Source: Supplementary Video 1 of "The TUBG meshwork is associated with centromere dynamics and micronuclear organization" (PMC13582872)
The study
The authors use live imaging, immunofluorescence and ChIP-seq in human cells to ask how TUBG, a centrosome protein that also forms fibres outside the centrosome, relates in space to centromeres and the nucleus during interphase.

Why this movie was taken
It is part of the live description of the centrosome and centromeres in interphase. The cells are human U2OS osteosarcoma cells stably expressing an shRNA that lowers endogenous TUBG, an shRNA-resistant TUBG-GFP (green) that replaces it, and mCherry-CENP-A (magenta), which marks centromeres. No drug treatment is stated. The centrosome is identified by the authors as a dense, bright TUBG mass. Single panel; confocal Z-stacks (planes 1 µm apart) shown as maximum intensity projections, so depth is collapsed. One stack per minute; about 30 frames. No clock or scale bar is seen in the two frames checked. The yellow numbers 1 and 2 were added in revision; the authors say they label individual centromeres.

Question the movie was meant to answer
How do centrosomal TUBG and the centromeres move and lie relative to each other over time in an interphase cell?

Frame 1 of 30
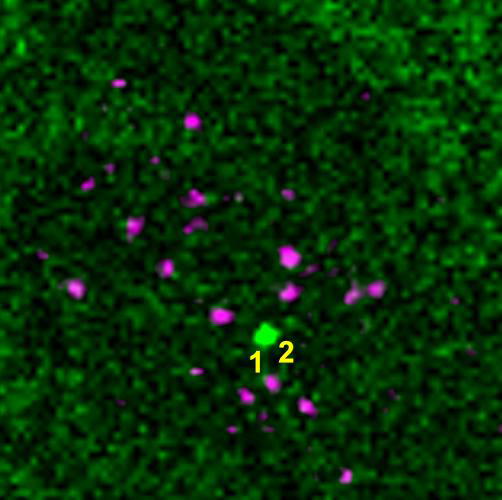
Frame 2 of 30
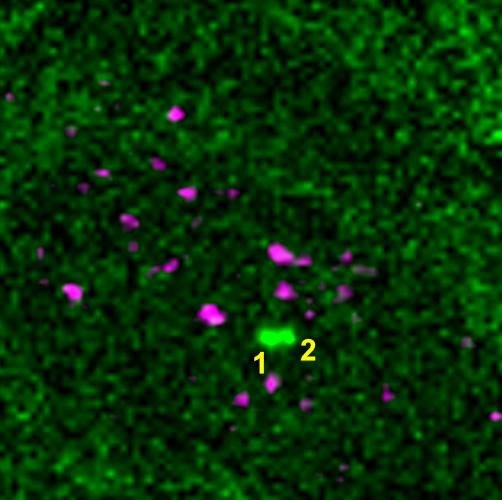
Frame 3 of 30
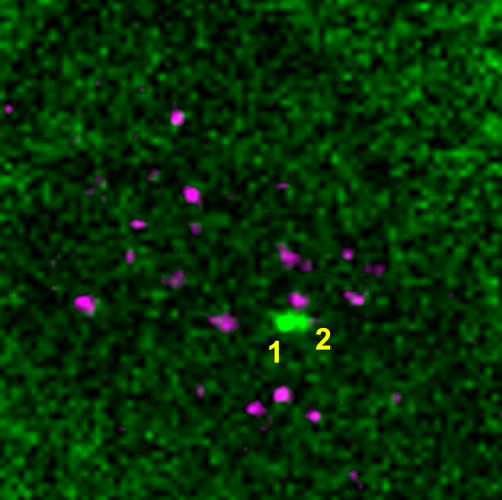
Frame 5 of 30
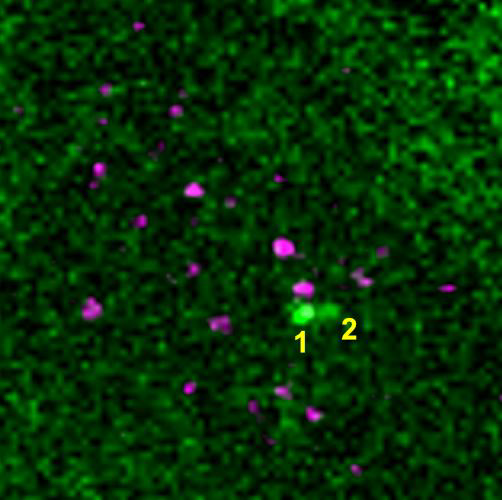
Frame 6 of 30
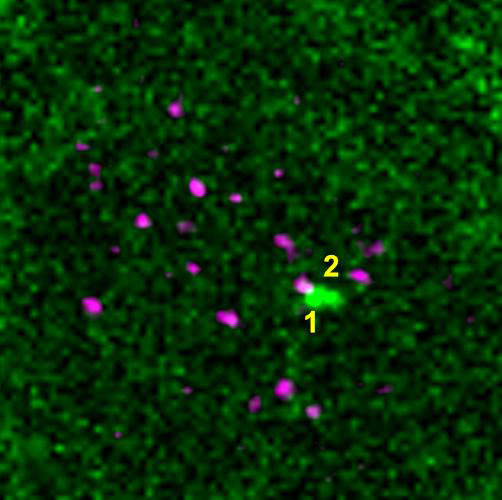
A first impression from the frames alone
Seen from one centromere, the centrosome makes an out-and-back excursion: up one side, across, and down the other. One bright CENP-A focus can probably be followed through the whole movie. Measured against it, the centrosome starts well below (frames 1-4), climbs along its right side (5-11), lingers to its right (11-17), sweeps left past it (17-22), then descends on its left (23-30) to about its starting distance. This is seen in the frames and depends on the focus identity holding. Using a centromere as reference cancels stage and cell drift, and a nuclear turn of about ten degrees looks too small to produce the whole loop. The notes treat the steps as changing neighbours, whereas this path looks like a coherent excursion and return. Inference: the centrosome may be tethered to a home region and be pulled out and back by microtubules, or a nuclear rocking motion in depth may carry the chromatin beneath it. A random walk can also return by chance in one cell.

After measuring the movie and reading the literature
A centrosome loops over the nucleus and returns
In the one cell where it could be measured against nine centromeres inside the nucleus, the centrosome of a non-dividing human cancer cell moved out, crossed over and came back close to its starting place within half an hour in a flattened view; whether anything pulls it back, and how much a tilting nucleus contributes, was not tested.

The centrosome usually sits beside or over the interphase nucleus. The first reader proposed that, seen from one centromere, it goes up one side, across and down the other. In the one cell that could be measured, this path is there in the projected images. Its cause is untested, since Z-stacks, more cells and perturbations were not available.

The chosen CENP-A focus was linked in all 30 frames. From it, the centrosome starts 80 px away, climbs on the right, lingers, passes within 9 px at frame 19 and descends on the left to 81 px at frame 28; it then overshoots to 119 px. In a frame built from nine centromeres it travels 406 px, reaches 113 px from its start and ends 24 px away. All nine foci used alone give the same sense of loop, though they belong to one nucleus. Centromeres wander much less (rg 6-14 px against 43).

Drift and in-plane turning are removed; the turn spans about 20 degrees, more than the reader thought. Rocking in depth is harder. Centromere paths do not follow the centrosome (slopes within 0.12 of zero), but shared centromere motion with a free intercept explains 0.30-0.47 of its motion, and one centromere scores lower still. Centromere residuals also peak during the crossing. My simulated control was easier than the real case and I set it aside. Rocking may contribute; as main cause I give it 12%.

Tethering is weaker. Return in the nine-focus frame occurs in about 2% of simulated walks, but in the single-focus frame p is 0.08. The excursion is no larger than chance (p 0.25), and its area is ordinary if steps persist. All tests followed sight of one path. A persistent walk that returned by chance is at least as likely as a home region.

In Video 2 the centrosome also crosses a centromere doublet and returns to its first side, then moves farther off; nuclear rotation cannot be removed there. Four other opened movies were not testable.

The source paper describes Video 1 only as dynamic association. It measures centrosome motion along Z in 16 other centrosomes, calls it spatially constrained, and argues in review for tethered or motor-driven motion. Fig. 4a itself could not be opened. Reviews describe confined centrosome wandering with restoring forces. What remains new is one in-plane path in a centromere frame, a new case of known confined motility.

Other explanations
1. Persistent random walk, possibly confined by cell shape, that returned by chance: about 55%. For: lag-1 step correlation 0.22; excursion size and, with persistence, area are ordinary; n = 1 cell. Against: return p about 0.02 in the rigid frame, post hoc.
2. Nuclear rocking in depth as main cause: about 12%. Against: under rigid rocking, centromeres should carry scaled copies of the path by height; slopes stay within 0.12, so the foci would have to form a layer with depth spread about a tenth of the centrosome's height offset. For, or unresolved: with a free intercept the shared centromere motion explains 0.30, 0.41 and 0.47 of the centrosome motion at ranks 2, 3 and 4. Most centromeres score higher, but L1 is lower (0.15 and 0.38 at ranks 2 and 3), so the test separates imperfectly. Residuals peak at 25 px just when the centrosome crosses. The no-intercept result (106% unexplained against 14% in simulation) is not a fair comparison: the simulated centrosome sat at the centroid and the simulated nucleus did not turn; I give it no weight.
3. In-plane rotation or drift: under 3%; removed by the rigid fit.
4. Identity swap of the reference focus: about 5% for the single-focus path (17-19 riskiest); it would not explain the nine-focus result.
5. Splice or repeat: not seen; exact-duplicate testing was not run.

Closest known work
Nearest: PMC13582872 (source, opened). Same: centrosome motion at the nuclear periphery, called spatially constrained, n = 16 centrosomes. Differs: Z axis, Lamin B reference. Left as new: one in-plane path in a centromere frame in one cell, with out-and-back shape.
PMC7348834 (review, opened, passages): dynein-dependent centring, random movement within an actomyosin-free zone when microtubules are lost, oscillation about the cell centre when dynein and myosin are inhibited. Same: confined motion with a restoring force. Differs: cell frame, no centromeres.
PMC10959756 (review, opened, passages): interphase centrosome held by balanced pushing and pulling; mother centriole goes to the midbody and back (citing Piel 2000). Same: excursion and return. Differs: end of cytokinesis, no nuclear frame.
PMC11092853 (opened, passages): centromere and centrosome tracking in RPE1; G1 imaged every 15-30 min without a usable centrosome axis, so it neither shows nor contradicts this.
PMC10791920, PMC2850381 (abstracts only): LINC and BICD2/dynein coupling of centrosome and nucleus at mitotic entry.

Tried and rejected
Raw-coordinate path: net 46 px, no persistence, loop partly hidden by drift. Affine frame: same loop. No-intercept rocking model and its simulation: withdrawn as an unfair comparison. Free-intercept model: explains 0.30-0.47, so rocking is limited, not excluded. Plain random-walk p for area (0.015): not kept, since persistent walks give 0.07-0.35. Excursion size tests: negative (p 0.25 and 0.17). Single-focus return test: p 0.08. Removing the 8-9 jump or the last two frames: loop stays. Not run: exact-duplicate frame test, micrometre calibration, separate tracks for the two green bodies.

